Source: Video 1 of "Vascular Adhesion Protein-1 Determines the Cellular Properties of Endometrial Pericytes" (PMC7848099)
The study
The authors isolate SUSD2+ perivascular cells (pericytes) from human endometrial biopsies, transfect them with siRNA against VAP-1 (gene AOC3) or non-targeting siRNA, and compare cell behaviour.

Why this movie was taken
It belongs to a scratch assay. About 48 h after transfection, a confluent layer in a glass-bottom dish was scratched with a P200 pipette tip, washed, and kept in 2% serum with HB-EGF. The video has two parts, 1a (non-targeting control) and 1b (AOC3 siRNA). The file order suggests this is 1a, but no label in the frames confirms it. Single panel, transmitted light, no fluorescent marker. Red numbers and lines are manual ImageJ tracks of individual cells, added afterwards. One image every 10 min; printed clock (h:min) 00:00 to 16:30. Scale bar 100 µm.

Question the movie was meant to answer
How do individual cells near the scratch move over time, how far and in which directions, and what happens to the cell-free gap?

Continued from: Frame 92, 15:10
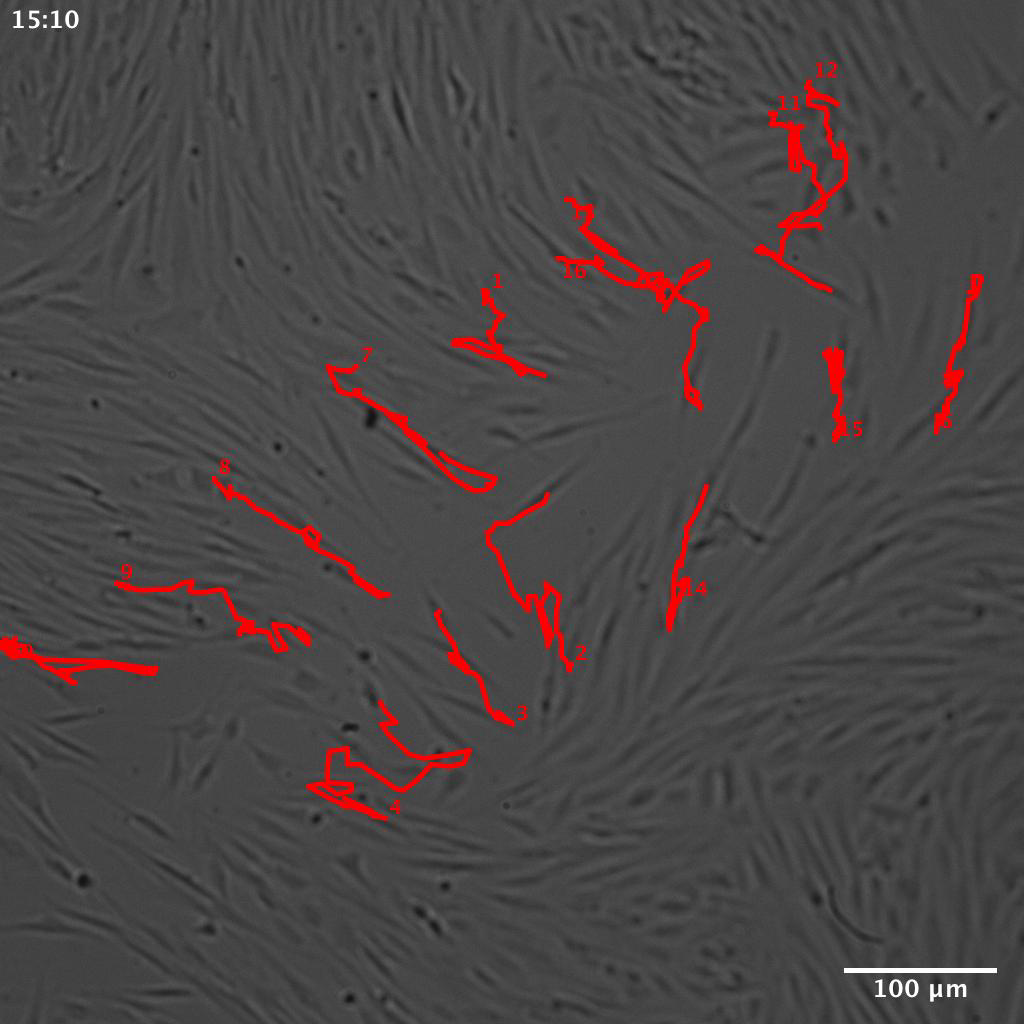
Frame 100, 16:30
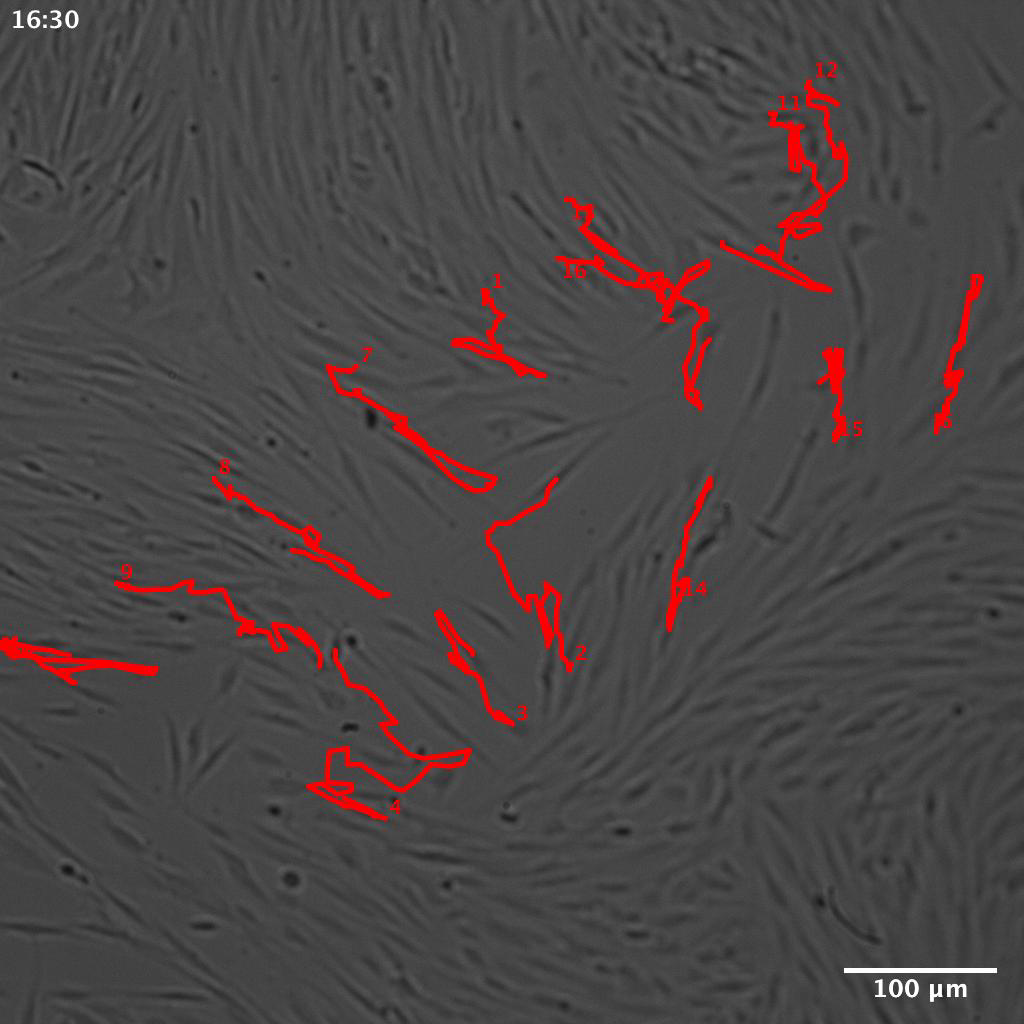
The pericytes finish the recording still filling the gap by reversible, cell-by-cell migration, and several leaders now back away. The largest reversal follows a visible encounter: cell 11, whose front had reached an untracked spindle, leaves it after about 15:10 and travels some 75 µm back toward its own sheet, most of it by 16:00. This is a good candidate for contact inhibition of locomotion, although the long pause at the contact means another trigger is possible. Cell 3 withdraws in stages over about 35 µm and cell 8 continues its gradual retreat by about 45 µm; they separate without visible contact. Cells 7, 16 and 6 also go backward by 30 to 40 µm, while cells 2 and 14 nearly stall.

Elsewhere the margins do converge: cell 4, earlier a shuttler, travels about 45 µm and cell 9 about 28 µm, bringing them within roughly 15 µm, close enough that their bodies probably touch. Cell 10, long parked at its start, sets out again for about 40 µm.

An untracked cell in the upper sheet rounds by 15:40, appears doubled at 15:50 and then begins to re-spread, probably another division. Open patches persist between spindles at 16:30, so the wound is substantially colonised but not closed, and VAP-1's role needs the knockdown comparison.

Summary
Endometrial pericytes fill a scratch mainly as individual, spindle-shaped migrants. Losing neighbours on one side frees edge cells to protrude; adhesion and contraction then presumably pull each body forward. Whether HB-EGF helps is unclear: in related stromal cells it guided migration up a gradient but did not raise random motility when uniform (PMC3549986). Two aligned sheets faced a gap of roughly 200 µm at 00:00. Most edge cells barely advanced until about 02:10, while some rounded border cells re-spread. Starts were staggered by 04:20, and by 08:40 the upper-left sheet was clearly invading (cells 8, 9, 10 and 13). Polarity was unstable: around 10:50 cells 4 and 10 retraced 55 to 60 µm. Cells 2 and 7 approached, their processes met at about 14:00 to 14:10, and cell 7 then reversed. Cell 8 backed off after 14:40, cell 3 followed, and cell 11 reversed some 75 µm after reaching an untracked spindle. Cell 4 came close to cell 9. At least ten cells, mostly within the sheets and one at the wound edge, rounded up and became doublets between 02:10 and 15:50. At 16:30 spindles colonised most of the strip, but open patches remained.

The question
The movie answers this partly. Comparing 00:00 with 16:30, cells 9, 2 and 4 ended about 145, 120 and 115 µm from their starts, cells 8 and 14 about 70 µm, and cell 15 about 40 µm after reaching 60. Cell 13 ended about 105 µm and cell 16 about 115 µm away; cell 16 led throughout. Cell 10 went out roughly 100 µm, was back at its origin by 13:00, and ended about 45 µm out. Upper-left cells mostly travelled into the gap; cells 6 and 14 moved obliquely along it, and many reversed. The bare area fell slowly at first, to about 96% of its starting value by 02:10, then to roughly 75% by 06:30, 40% by 10:50 and 15% by 15:10, as single spindles filled the strip without closing it. Tracks overlap where cells retrace their paths, so single-cell distances are good to perhaps 10 µm. One field, probably the control, says nothing about VAP-1's effect.

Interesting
First, cells 7, 8, 10 and 11 reversed along nearly the same line they came by. Their bipolar bodies may exchange front and rear. Cells 7 and 11 did so after visible contact, which fits contact inhibition of locomotion, a known property of mesenchymal cells (PMC4509518); cell 8 did so with no contact seen. The reversals are clear, but the cause is uncertain. Imaging an F-actin or Rac reporter at one-minute intervals, in crowded and isolated cells, would separate spontaneous switching from contact inhibition.

Second, cells travelled along their neighbours' long axes. Cells 7, 8, 9, 10, 11 and 13, in a sheet lying steeply to the wound, and cells 6 and 14, in one lying more nearly along it, made their farthest excursions within about 10° of local alignment, whereas cells 2, 3, 4 and 15 did not. Sheet alignment may therefore steer entry as much as free space does. I am moderately confident of this. It could be tested by scratching parallel and perpendicular to cells aligned on grooved substrates.

Third, cells divided repeatedly despite low serum, mostly 70 to 200 µm behind the original margins, so gap filling may include some proliferation and some crowding from behind. Division is very likely from the rounding and doublets, though unproven without a nuclear marker; any dependence on HB-EGF is a guess. Histone labelling, EdU, a mitotic inhibitor and a scratch without HB-EGF would measure its contribution.

